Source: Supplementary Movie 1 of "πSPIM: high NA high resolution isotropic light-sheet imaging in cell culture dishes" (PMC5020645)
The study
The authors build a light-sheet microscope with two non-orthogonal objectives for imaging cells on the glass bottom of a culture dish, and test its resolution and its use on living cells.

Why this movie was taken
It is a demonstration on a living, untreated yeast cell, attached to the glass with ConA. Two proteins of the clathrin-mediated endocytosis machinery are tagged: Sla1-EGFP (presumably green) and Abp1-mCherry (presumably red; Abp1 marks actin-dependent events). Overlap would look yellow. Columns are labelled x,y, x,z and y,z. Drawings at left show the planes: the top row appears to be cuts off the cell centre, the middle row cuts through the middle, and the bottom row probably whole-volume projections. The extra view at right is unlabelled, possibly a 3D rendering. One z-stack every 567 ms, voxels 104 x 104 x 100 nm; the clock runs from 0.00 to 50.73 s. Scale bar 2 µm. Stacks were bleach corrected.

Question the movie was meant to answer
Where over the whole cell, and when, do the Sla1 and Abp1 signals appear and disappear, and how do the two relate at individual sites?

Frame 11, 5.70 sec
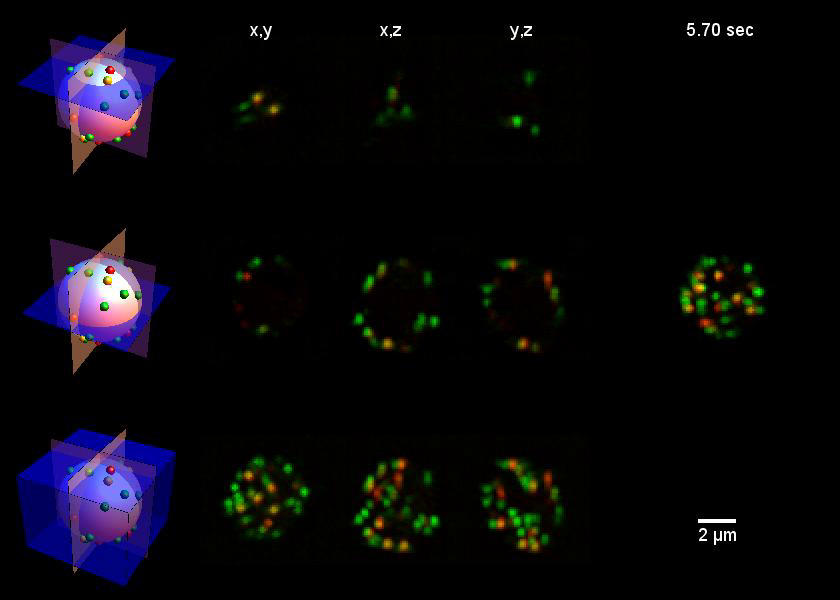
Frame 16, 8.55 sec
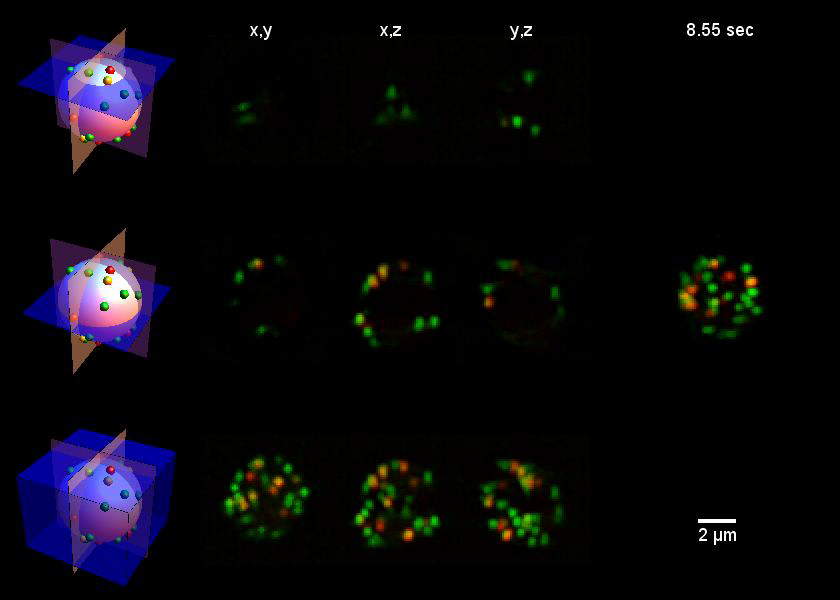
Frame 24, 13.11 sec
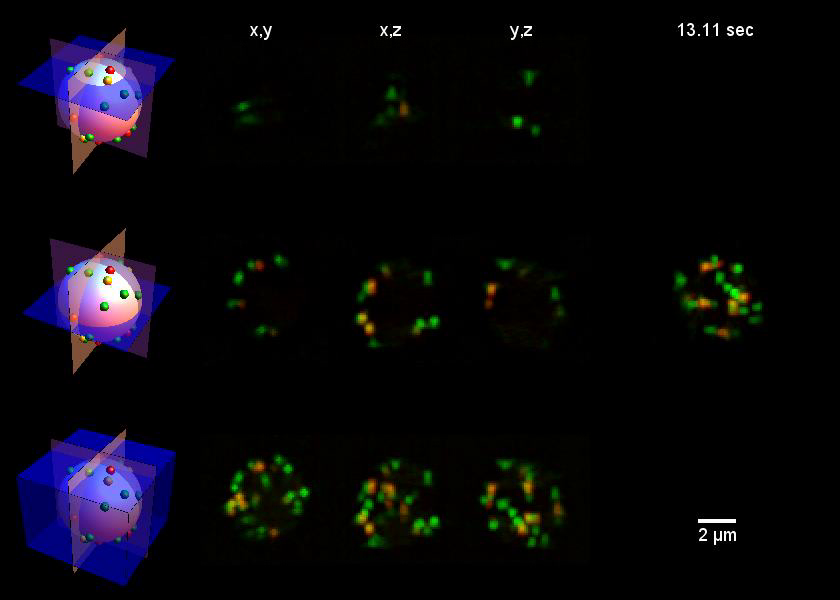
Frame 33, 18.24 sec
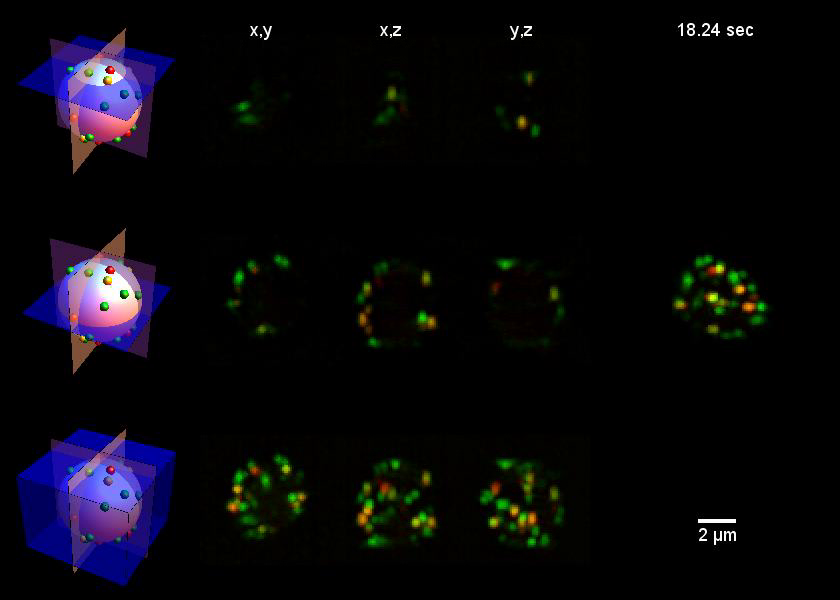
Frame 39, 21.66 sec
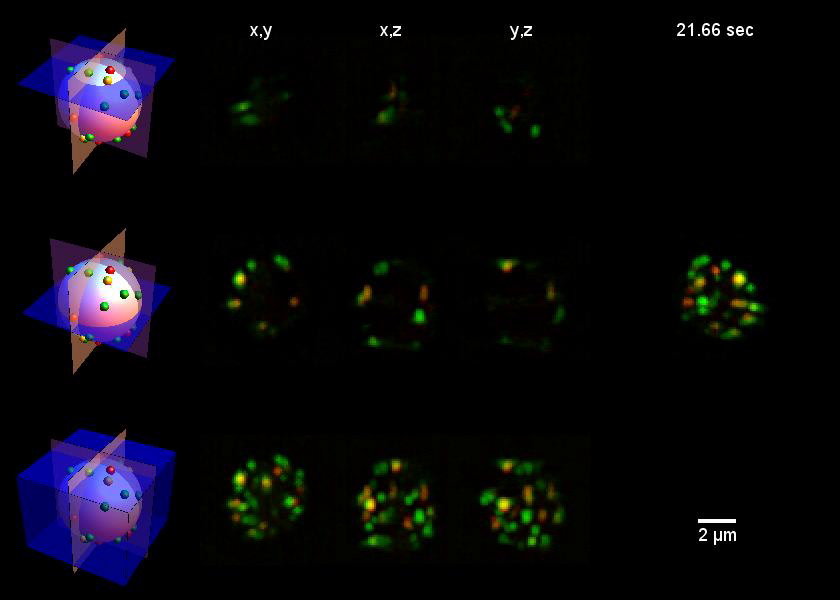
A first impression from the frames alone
Neighbouring coats seem to fire in spatial order along one arc of cortex, like a small travelling actin wave. Frames: at about 8.5 s the Abp1-rich sites on this rim sit at the upper shoulder. By about 11-12.5 s the mid-rim sites carry Abp1. By about 13-17 s the strongest Abp1 is at the lower shoulder, while the upper sites are losing signal. The span is roughly 2 µm in roughly 8 s, judged by eye from the sheets. The notes conclude that there is no obvious wave and that timing is local, and this arc is the best counterexample. Inference: an excitable signal (PIP2, Cdc42, Las17 activators), actin or an activator handed from site to site, or cargo or tension shared between neighbours could couple adjacent sites. With only four or five sites, chance order is a real possibility.

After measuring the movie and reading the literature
Apparent actin wave in yeast: probably chance order
In one yeast cell four endocytic sites on one side show their main actin burst in top-to-bottom order, but three others on the same arc fire much later and one of the four glows early out of turn, so nothing shows a wave, although one brief local wave could not be detected by these tests.

In budding yeast an endocytic site builds a coat (Sla1), then a burst of branched actin (Abp1), and moves inward. The first reader saw neighbouring sites on one side of a cell fire in order, as a small travelling wave might make them.

Limit first: these tests cannot exclude that one episode. A single inserted four-site wave was detected in 5% of trials, and even four five-site waves in only 70%. The original stacks, other cells and activator reporters are not available.

What is seen. Four left-rim sites in the middle x,z section reach half-maximal Abp1 in top-to-bottom order, over about 5 s and 3.9 µm. That is 4 of 7 sites counted on the arc. The other three fire at frames 33, 38 and 39, ten seconds or more after the front would have passed. The largest step, 2.2 µm, takes one frame; a 0.7 µm step takes 2.3 s. At low threshold the order changes: upper precedes shoulder, and lower-mid shows early Abp1 before mid. The late sites are not decisive, because some coats were young or dim when their neighbours fired.

Across the cell, 43 Abp1 onsets rebuilt in 3D show no distance dependence (r = -0.04, p = 0.82) and no excess of ordered four-site chains (3 against 2.2). With gaps as wide as this arc needs, 73% of shuffles contain one. The x,z projection alone has a nominal excess (p = 0.028) that the other views and 3D do not share. Supplementary Movie 2, about 300 events, has no chain excess, while large inserted waves are detected. So frequent or large waves are unlikely in these two recordings.

Movie 2 hints at undirected synchrony at 0.6-1.5 µm (z about 1.2-2.7). Many bins were tested, and the main movie has no near excess. Its one high bin is far, 2.3-3.2 µm (p = 0.009, uncorrected), and I cannot explain it.

The paper does not measure neighbour order: Figure 4 shows staggered events and average traces, and the supplement has legends only. The nearest work I opened ties actin onset to a per-site threshold of WASP and WIP (PMC5559269), and proposes local triggering by Sec4p (PMC4985162).

Untested: cause. That each coat keeps its own clock is inference.

Conclusion: a partly real sequence, most simply chance alignment of separately timed events (about 80%); a small local wave stays possible (about 8%).

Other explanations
1. A genuine small local wave or hand-off, possibly acting only on ripe coats (about 8%). For: ordered main onsets of four sites; skipped coats may be immature; global power for one four-site wave is 5%. Against: uneven delays including 2.2 µm in one frame, low-threshold reversals, 3D tracks starting upper before shoulder. No repeat in Movie 2.

2. Undirected short-range synchrony (about 8%). For: Movie 2 has mildly more pairs starting within 4 s at 1-1.5 µm (197 against 176, z 1.6-1.9; other threshold z 2.4-2.7) and at 0.6-1 µm (z 1.2-1.8). Against: many bins tested; track splits, moving patches and changing density could give it; no near excess in the main movie (4 against 8.0 at 0.3-1 µm; 11 against 11.0 at 1-1.5 µm). That movie's only high bin is 2.3-3.2 µm (58 against 45.5, p = 0.009 uncorrected), unexplained. Movie 2 also has a deficit below 0.6 µm (39 against 66), probably spot-separation limits.

3. Patches moving through the section (about 3%). Against: likely matching 3D tracks lie at similar depth (y 493-508 px) and the same row appears in the whole-volume projection. Late inward movement does occur.

4. Scan delay or bleach correction (about 1%). A stack takes at most 0.567 s, too short for the 4.6-5.1 s order, but it may bear on the one-frame upper-to-mid step. Bleach correction acts on whole stacks. Both inferred, not tested.

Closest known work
PMC5559269 (passages opened), nearest for mechanism: in budding yeast, productive actin assembly is switch-like when Las17/WASP and Vrp1/WIP reach a threshold (70-80% of maximum) at a site. Same process; neighbour order not addressed in the passages read.

PMC4985162 (passages opened), nearest for a shared trigger: Sec4p from exocytosis is proposed to promote cortical actin and endocytosis nearby. No ordered neighbour firing in the passages read.

PMC5020645 (source, passages opened): no neighbour timing.

PMC11451990 (abstract opening only): mother/daughter differences in endocytic initiation; regional, not a wave.

Searches gave no yeast neighbour-wave paper. Mammalian cortical waves are recalled from memory only. What is left as new: nothing established.

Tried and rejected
Kymographs of the three mid sections: staggered bars, no clear diagonal crossing successive sites. Pair timing per projection: near bins not significant; x,z 0.8-1.3 µm was nearest (p = 0.07), and x,y 2-3 µm nominally high (p = 0.044). Chain tests in 2D, 3D and Movie 2. Pair synchrony in Movie 2 over two thresholds, three windows, three nulls. Fixed-ROI onsets at four thresholds and power for small waves. Not possible: original stacks, other cells, activator reporters. Not tested: Sla1 age against Abp1 onset.

